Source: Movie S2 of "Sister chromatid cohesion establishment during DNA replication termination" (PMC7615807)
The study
The authors use cell-free Xenopus laevis egg extracts to replicate single λ DNA molecules tethered to a surface, and image fluorescent proteins to learn what happens to cohesin already on the DNA when a replication fork meets it.

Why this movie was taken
It follows the replisome directly, without the nascent-DNA marker Fen1-mKikGR used in other experiments, in case that marker altered the outcome. Recombinant Xenopus cohesin labelled with JF646 (magenta) was loaded onto the DNA before replication. Extract depleted of its own GINS was supplied with purified LD555-labelled GINS, a part of the CMG helicase, so this signal marks replisomes (presumably the green channel; the colour is not stated for this movie). Origin firing was limited so that single forks could be followed. The single panel is a narrow strip, 338 by 32 pixels, 45 frames, apparently with the DNA running lengthwise. No DNA stain is mentioned. Frame interval and scale are not given.

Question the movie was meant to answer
What happens to pre-loaded cohesin and to the replisome when they meet on the DNA?

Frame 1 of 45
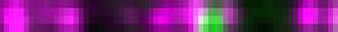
A single λ DNA molecule, tethered to a surface in frog egg extract, carries two machines that must share the same track. Cohesin is a ring of SMC1, SMC3, RAD21 and a STAG subunit that can encircle DNA; after replication, it holds sister chromatids together. The replisome is built around CMG, in which Cdc45 and GINS activate the MCM2-7 motor, which encircles the leading-strand template and unwinds the duplex ahead of the polymerases. Because GINS joins MCM only when an origin is activated, a lasting GINS focus on DNA reports an assembled helicase. When a fork reaches cohesin, the ring could be passed, pushed ahead, evicted or transferred behind onto the daughters, or it could stall the fork.

At the start, cohesin already occupies several separate sites along the DNA, in foci of unequal brightness that probably hold different numbers of complexes. One strong GINS signal shows that helicase has probably assembled, consistent with limited origin firing. It is elongated along the DNA, which suggests an unresolved sister pair more than one CMG, though no direction of travel is known yet. Cohesin flanks it on both sides, strong on one and weak on the other, but at optical resolution they could still be a kilobase or so apart, so contact is not established. A fork travelling either way should meet some.

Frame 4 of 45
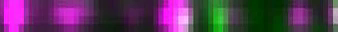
The single GINS signal now resolves into two, favouring the unresolved sister pair I left open: one origin probably fired and its two CMGs are travelling apart. Their movement is unequal. One GINS signal shifts step by step toward the neighbouring cohesin, while its presumed sister ends only slightly farther the other way, within the range of jitter.

The advancing GINS does not leave the adjacent cohesin behind. Their overlap persists, and cohesin shifts with it, mostly on its leading side, until it closes on the next cohesin focus and the two merge. This looks like a fork pushing a mobile ring along the duplex, although cohesin sliding independently or local DNA motion could contribute. The most distant cohesin on that side barely moves, which argues against drift of the whole molecule.

The sister GINS also starts with cohesin beside it on its outward side, but that weak signal stays about where it was and loses half its brightness; this sister has not visibly moved it. Farther out, an isolated cohesin wanders toward the origin without a resolved GINS focus touching it, so cohesin movement alone does not prove pushing. Its dimming in the latest frame is too brief to call unloading.

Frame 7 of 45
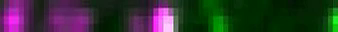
The advancing fork is now closing into the cohesin ahead of it. The leading GINS signal steps toward that cohesin, hesitates, then steps again, while the cohesin's leading edge advances less than half as far. The broad cohesin signal thus becomes one compact focus that overlaps GINS more fully, and none is left in the stretch behind the fork. Pushing and gathering cohesin could explain this, but so could the start of bypass or transfer, which would look the same until the signals separate. The presumed sister GINS stays nearly fixed, so that fork is paused, slow, or not replicating at all.

The weak cohesin beside that sister fades away without being carried anywhere, so the two forks now differ: one holds cohesin, the other has none that can be resolved. Beyond it, the isolated cohesin that was dimming fades out too. No resolved GINS reached it, so fork-driven eviction is unlikely; spontaneous release, bleaching or sliding away remain possible, and the same may hold at the sister. Ahead of the fork, another cohesin focus spreads and dims, probably through sliding or separating complexes, while the most distant one holds its position.

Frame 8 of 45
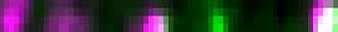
The fork and the cohesin it has met move forward together, which strengthens the pushing interpretation. In one frame the GINS signal and the merged cohesin shift the same way, farther than the presumed sister GINS or the most distant cohesin, so small whole-molecule motion does not explain all of it. Cohesin still sits on the leading side with GINS at its rear, and a faint cohesin that lay just ahead is now only a shoulder on its front, so the fork may be gathering it as well. None is resolved in the stretch between the two GINS signals. Transfer onto the daughters should eventually leave cohesin there, so this step gives no support for it, though one step cannot rule it out.

On the far flank, a very bright signal in both the cohesin and GINS channels appears abruptly beyond the presumed sister fork, where only GINS was visible in the frame before. Weaker signals of both proteins lay at that same limit of the view when the movie began, so this may be a protein aggregate landing, or a cluster already near the DNA that has swung into view. A fork gathering cohesin would not do this in one frame. Whether it is on this DNA is unclear.

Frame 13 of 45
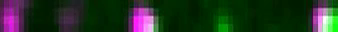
The fork takes another step with cohesin still at its front, then largely holds position. GINS and the merged cohesin advance together in one quick move early in the interval. Part of that move is shared by the distant cohesin and the sister GINS, so the DNA itself shifted. The sister then returns while the fork pair stays forward, leaving the two GINS signals farther apart: a real net advance. Cohesin stays ahead of GINS through the later jitter, and none is resolved between the forks, so pushing still fits better than bypass or transfer. The hesitation could be resistance from the cohesin, but forks also pause without obstacles.

Ahead, the diffuse cohesin shrinks to a faint remnant before the fork reaches it. Spontaneous release, bleaching or sliding away could each explain this; collision-driven eviction does not.

The bright two-protein body on the far flank persists, but its cohesin signal falls by about half while its GINS does not fall in step. Bleaching of the cohesin dye or loss of cohesin from the body could explain that. Its cohesin also lies to the same side of its GINS as at the fork, so imperfect overlay of the two channels may add to the apparent lead, and the shared movement is the stronger evidence for pushing.

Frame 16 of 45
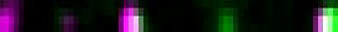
The fork resumes its advance and takes its cohesin with it, so the earlier hesitation was a pause and not a permanent block. GINS and cohesin shift only slightly at first, then step forward together in the newest frame. The presumed sister GINS ends slightly the other way, at the limit of its earlier jitter, and the faint cohesin ahead barely moves, so drift of the whole DNA cannot explain the widening gap between the GINS signals. The most distant cohesin does creep the same way as the fork, so some local DNA motion or sliding may contribute.

Cohesin keeps the leading position with GINS at its rear, and the stretch between the GINS signals stays free of resolved cohesin. This fits MCM2-7 translocation driving a mobile ring along unreplicated duplex; stable transfer behind the fork still has no support.

The haze of GINS along the DNA also clears in these frames, while both fork foci keep their signal. If that haze is unbound protein, perhaps removed by a change of extract, then each CMG is holding the GINS it was built with and is not being resupplied from solution. The weak cohesin ahead persists, so the fork is closing on it.

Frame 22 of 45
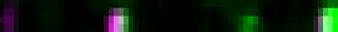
Both forks are now travelling, in opposite directions. The presumed sister GINS, which I had called nearly fixed, moves steadily outward well beyond its earlier jitter, so it probably marks an active replisome that had been paused or slow. No cohesin is resolved on it. The cohesin-bearing fork mostly holds position, then takes two quick steps at the end, and the gap between the GINS signals widens by about two fifths. Opposite movements cannot come from whole-molecule drift, which supports two CMGs unwinding outward from one origin.

Cohesin stays on the leading side of its GINS through both the pause and the steps, and none is resolved between the forks. Continued pushing remains the best reading; bypass or stable transfer gains no support.

Cohesin dims at every site late in the interval: by about a third at the fork, by about two thirds at the most distant site, and in the bright body, while the fork's GINS keeps its brightness. The faint cohesin ahead also fades out before visible contact. A loss shared by sites that no fork has touched points to dye bleaching or general release, not eviction by collision, and the cohesin at the fork has kept more of its signal than the distant cohesin.

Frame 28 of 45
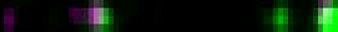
Both replisomes keep unwinding outward, and the one with cohesin still carries it in front. The cohesin-free sister GINS advances in nearly every frame, covering about one and a half times the distance of its partner, and the gap between them widens by more than a third. Pushed cohesin may slow a fork, but this sister was the slower one early in the movie, so one pair cannot show that. The most distant cohesin stays put, so DNA drift does not explain the spreading.

Cohesin dims and recovers at the fork but stays on the leading side of GINS, and none is resolved between the forks. Pushing remains favoured over bypass or stable transfer.

Weak cohesin reappears ahead of the fork and shifts back and forth, so the earlier fading need not have been release. In the newest frame it is brighter and nearly joins the fork's cohesin, which has dimmed. Either a mobile ring has slid back to meet the fork, or some of the pushed cluster has slipped forward along the unreplicated duplex; one frame cannot tell.

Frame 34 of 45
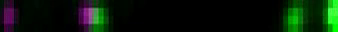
The fork has probably absorbed the weak cohesin ahead of it, then largely pauses. That cohesin first bridges to the fork's own cohesin, then the combined signal becomes one compact focus on the leading side of GINS, leaving none resolved before the distant site. Either history I left open, a ring met by the fork or one that briefly slipped forward, ends here with cohesin regathered in front. The focus flickers too much to count complexes.

GINS and cohesin lunge forward together, partly fall back and hold, for a small net gain. Isolated fly CMG can move backward, but leading-strand synthesis is expected to oppose that (PMC6517413), so the retreat is probably DNA fluctuation. The cohesin-free sister advances early, then stalls within a frame or two of its partner, close to the bright body. Cohesin therefore need not cause the slowdown; a shared cause such as DNA tension, or the body as an obstacle to the sister, is possible. Still no cohesin is resolved between the forks, favouring pushing over stable transfer.

The bright body shifts outward and the last of its cohesin signal, falling since it arrived, nearly disappears while GINS stays bright. That gradual loss suggests bleaching or slow release.

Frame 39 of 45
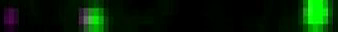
The cohesin-bearing fork stays paused, holding its cohesin without passing it or leaving it behind. GINS barely moves, while cohesin remains on its leading side and none is resolved between the forks. The distant site stays ahead of the fork, uncontacted. A pause without transfer is compatible with pushing but adds little to it, and its cause remains unknown.

Cohesin at the fork brightens for one frame, then falls to less than half of that and keeps weakening. The distant cohesin holds its brightness until the newest frame, so this drop is not simply shared fading. Some complexes may have left the pushed group, or a few dyes may have bleached by chance; either could look like this.

On the other flank, the bright GINS-rich body moves abruptly inward and sideways off the line of the DNA, then settles back across that line near its new place, so it is probably loosely attached or on mobile DNA. The sister GINS shifts outward and dims just beforehand, then is no longer resolved. While the body is off the line, no sister signal shows where the DNA should run, so simple masking by the brighter body is less likely than loss of the CMG, bleaching, or being pulled aside with the body. The distance between the forks can no longer be followed reliably.

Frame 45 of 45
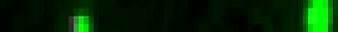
The fork leaves its pause and again carries cohesin forward. GINS hardly moves at first, then advances in small steps over the remaining frames. Cohesin shifts with it and stays at its leading edge to the last frame, with none resolved behind. The GINS-rich body on the far flank only jitters, ending slightly the other way, so common image drift does not explain the advance.

The most distant cohesin vanishes in a single frame, just before the advance begins, and does not return. The fork was still well short of it, so direct eviction is unlikely; bleaching of the last dye, release or sliding away remain possible. Its loss also removes the landmark on that side, so local DNA motion is harder to exclude.

Cohesin at the fork loses about half of its remaining signal while GINS stays bright, and what is left is faint but still moves with the fork. Bleaching or loss of some complexes could explain this. Overall, this molecule supports a replisome pushing mobile cohesin without Fen1-mKikGR present; it shows no stable transfer behind the fork, though dim or unlabelled cohesin there could be missed.

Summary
In this frog egg extract, CMG helicases, marked by GINS, unwind a λ DNA molecule already carrying cohesin. Frame interval is not given, so times are frame numbers. One elongated GINS signal (frame 1) splits into two by frame 4, probably sister replisomes from one origin. One fork meets neighbouring cohesin, gathers it into a compact focus (frames 4-7) and carries it forward in steps separated by pauses (frames 8-45), with cohesin leading and GINS behind. It probably takes in weak cohesin ahead by frame 34. The sister starts beside weak cohesin that fades by frame 7 without being carried. It stays nearly still, advances from about frame 16 to 31, stalls, and is lost from view after frame 35. Their opposite movements cannot be whole-DNA drift. The likeliest mechanism is that CMG translocation drives a ring that can slide on unreplicated duplex. Cohesin elsewhere fades without visible fork contact, and the pushed focus is weak by frame 45, although GINS stays bright.

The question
The movie answers partly. When this replisome meets cohesin, it keeps moving and cohesin travels ahead of it; neither is immediately lost. Frames 4-8 show the encounter and joint movement, and frames 16, 34 and 45 show cohesin still on the leading side; the gap between the GINS signals grows until the sister stalls near frame 31. No stable cohesin is resolved behind the fork, so transfer or bypass has no support here, and this occurs without Fen1-mKikGR. This fork's pauses never became permanent arrest. However, this is one molecule with one clear encounter, contact is below resolution, and dim, unlabelled or briefly transferred cohesin could be missed. The bright two-protein body shows a similar offset between channels, so the size of cohesin's lead is uncertain, and cohesin held on leading-strand DNA right at the fork could look alike, as noted for yeast replisomes (PMC7619401). In that yeast system a minority of encounters ended in passage, so one molecule cannot give the frequency of each outcome. What happens when forks converge is not shown.

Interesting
1. The pushed cohesin does not grow steadily brighter as more is gathered. Up to frame 34 it keeps more of its signal than the uncontacted distant cohesin or the bright body, which argues against steady shedding by the fork. After frame 35 it halves while the distant cohesin holds, so some complexes may then leave, or a few dyes bleach by chance. Confidence is low. Varying illumination, counting bleaching steps and comparing cohesin on unreplicated DNA would test this.

2. The presumed sister forks pause and advance at different times: the cohesin-free one lags early, then covers about one and a half times its partner's distance over frames 22-28, yet both slow near frames 30-31. They may be mechanically independent, with cohesin resisting only sometimes, or may share DNA tension. I am fairly confident of the asymmetry but not its cause. Comparing many fork pairs with and without cohesin, with the DNA position tracked, would test it.

3. Cohesin ahead of the fork wanders and fades before contact, and the most distant focus vanishes in one frame (40). Loaded cohesin may slide or exchange without a fork; the vanishing is clear, its cause uncertain. Blocking origin firing, altering WAPL and adding a bleaching control would separate these possibilities.

